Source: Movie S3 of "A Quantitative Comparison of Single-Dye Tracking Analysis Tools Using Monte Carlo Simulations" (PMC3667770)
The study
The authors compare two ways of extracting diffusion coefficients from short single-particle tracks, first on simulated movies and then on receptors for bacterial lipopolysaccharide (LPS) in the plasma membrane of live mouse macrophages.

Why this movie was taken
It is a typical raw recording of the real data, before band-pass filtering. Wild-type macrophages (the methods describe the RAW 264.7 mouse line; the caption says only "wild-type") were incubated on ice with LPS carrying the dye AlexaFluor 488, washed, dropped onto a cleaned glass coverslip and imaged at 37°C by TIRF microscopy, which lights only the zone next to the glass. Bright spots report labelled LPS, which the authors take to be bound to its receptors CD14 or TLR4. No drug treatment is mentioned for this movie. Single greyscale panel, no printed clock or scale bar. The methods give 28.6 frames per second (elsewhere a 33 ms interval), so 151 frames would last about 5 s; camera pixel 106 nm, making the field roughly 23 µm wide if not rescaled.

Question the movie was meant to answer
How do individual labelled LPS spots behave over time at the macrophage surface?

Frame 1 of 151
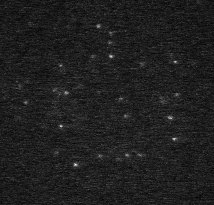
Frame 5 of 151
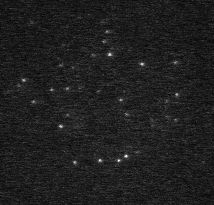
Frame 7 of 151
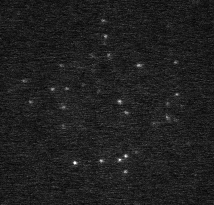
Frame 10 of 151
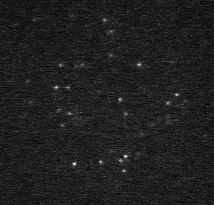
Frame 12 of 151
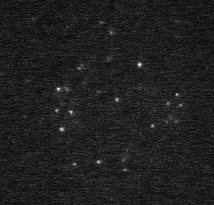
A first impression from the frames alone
One membrane site lights up in three separate epochs across nearly 5 s. Seen: LPS is visible at this site in frames 1-9, is lost, is visible again at frames 52-78, is lost again, and is visible a third time at frames 124-142. Each time it falls within about 0.2-0.4 µm of the same point, with dark gaps of over 1 s in the sampled frames. The notes describe only the last visit. Known: single dyes can have long dark states, and receptors can be captured repeatedly at fixed clathrin or actin sites. Inference: either one held LPS has very long dark periods, or different LPS molecules are captured in turn at a fixed site. LPS stuck to glass with a blinking dye is the dull alternative. The within-visit jitter of about 0.2-0.4 µm looks larger than that of the two immobile spots, which argues mildly for a loose membrane trap.

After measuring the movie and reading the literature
LPS keeps returning along one narrow path
At one point near a macrophage's edge a fluorescent bacterial lipopolysaccharide spot appears three times in five seconds, and all four of its arrivals and departures that could be watched on the inner side run along the same one-micrometre line, so it moves in and out rather than blinking in place.

What cannot be tested comes first: one cell, no membrane or actin marker, and no independent cell movie. The structure behind this behaviour is inferred.

A macrophage carrying fluorescent LPS was filmed by TIRF, which lights only membrane near the glass. The first reader saw one edge site light up three times and proposed long dye dark periods, a molecular trap, or LPS stuck to glass.

All three visits are real: frames 1-9, 56-78 and 124-143, with weaker light extending them to 1-13, 42-84 and 117-143. Their mean positions agree within about 65 nm. The authors' own tracker marks them as tracks 15, 39 and 71, without comment.

The frames between the stills change the meaning. The spot leaves inward in visit 1, arrives from and leaves to that same side in visit 2, and arrives that way in visit 3: four of four boundaries that could be watched on the inner side. One further boundary differs, the abrupt loss at the outer end in frame 144, perhaps bleaching. Jumps are three to four times larger along the line than across it in all three visits, while a nearby immobile spot moves equally little both ways. Steady blinking and glass sticking therefore do not explain the repeats.

Is line-like motion special to this site? No. Eleven of 34 other outer tracks are also directionally biased, against 11 of 151 in the authors' simulated free-diffusion movie and 2 of 21 inner tracks. Narrow membrane fingers or ridges at the cell's edge would explain this. The dark gaps could then be time spent on the dim inner side or elsewhere.

Several results go against a tidy finger model. This line is 35-45 degrees off radial. Brightening toward the outer end is clear when visits are pooled but significant in only one of its three tracks and in only 2 of 14 biased outer tracks, so an end pressed nearest the glass is a guess. A fluttering protrusion carrying a fixed LPS remains possible. Places with three visits are not rare near used spots (10%).

A trap is not shown: extra time at the outer end is weak (p 0.015-0.12, one usable visit). One molecule or several cannot be told.

The paper reports mobility classes and motion changes, not repeat visits or lines; its supplementary trajectory plot could not be displayed. Repeated arrest of GPI-anchored proteins and tip-held single molecules in filopodia are known. What is left is a modest new example, and a caution that fitting two-dimensional diffusion to such edge tracks may mix membrane shape with mobility.

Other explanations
1. Trap at a fixed clathrin or actin site. For: in visit 2, 20-22 of 43 frames at the outer end, more than uniform 1D diffusion predicts (p 0.07-0.12 at D 0.28; 0.015-0.03 at D 0.14). Against: site chosen for brightness; visits 1 and 3 are cut off at the outer end; the spot still jumps about 1 px per frame there. About 20%, possibly on top of a finger. No test here separates it.

2. One held LPS with long dye dark states. Against: 4 of 4 observable inner boundaries are movements. The abrupt end of visit 3 may be bleaching or blinking. Under 3% for the repeats.

3. LPS stuck to glass. Against: x scatter 1.9-2.3 px per visit, against 0.16 px for the immobile spot. Under 2%.

4. LPS fixed to a fluttering protrusion. For: also gives a line and brightness change. Against: 0.4 um in one frame is about 12 um/s, fast for filopodial growth (established knowledge). Passive flutter not excluded; about 10-15%.

5. Unrelated molecules crossing by chance. Against: random rate 0.75%. For: 10% around used places. Cannot explain the shared line and limit. About 5%.

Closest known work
Nearest opened: PMC5691105 (passages): GPI-anchored PrP and Thy1 arrest repeatedly for seconds in nanometre areas. Same: repeated stopping of GPI-anchored proteins (as CD14 is). Differs: not repeat visits to one site along a line. PMC5077179 (passages): single myosin 10 in filopodia by TIRF, held at the tip. Same geometry; differs: intracellular motor, directed movement. PMC7652837 (passages): CD14 in macrophages, D 0.11 um2/s on the basal membrane; same receptor, no line-like paths in the passages found. PMC3667770 (source, opened): same tracks labelled, not discussed. PMC3791455 (abstract only): macrophage filopodia hold E. coli. Left as new: one described example of LPS revisiting the end of a line-like path, and an excess of anisotropic outer tracks in this one cell. Only open-access titles and abstracts were searched.

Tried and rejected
Camera or stage artefact: rejected. Repeated frames: none. Blinking in place: rejected by the kymograph. Elongated track clusters as evidence of radial lines (p 0.004-0.035): weak, because free random walks are also elongated; replaced by jump anisotropy with the simulated S1 control. Outward brightening as a general near-glass-tip signature: came out against (2 of 14). Trap from end dwell: a first simulation gave p about 0.005 for tip fractions above 0.58, but ignored selection and truncation; the fairer visit-2 test is weak. Same molecule throughout: equal brightness (p 0.57) fits any similarly labelled LPS. My numeric trace of S4 is partly contaminated by printed labels; the S4 pictures are the valid check.

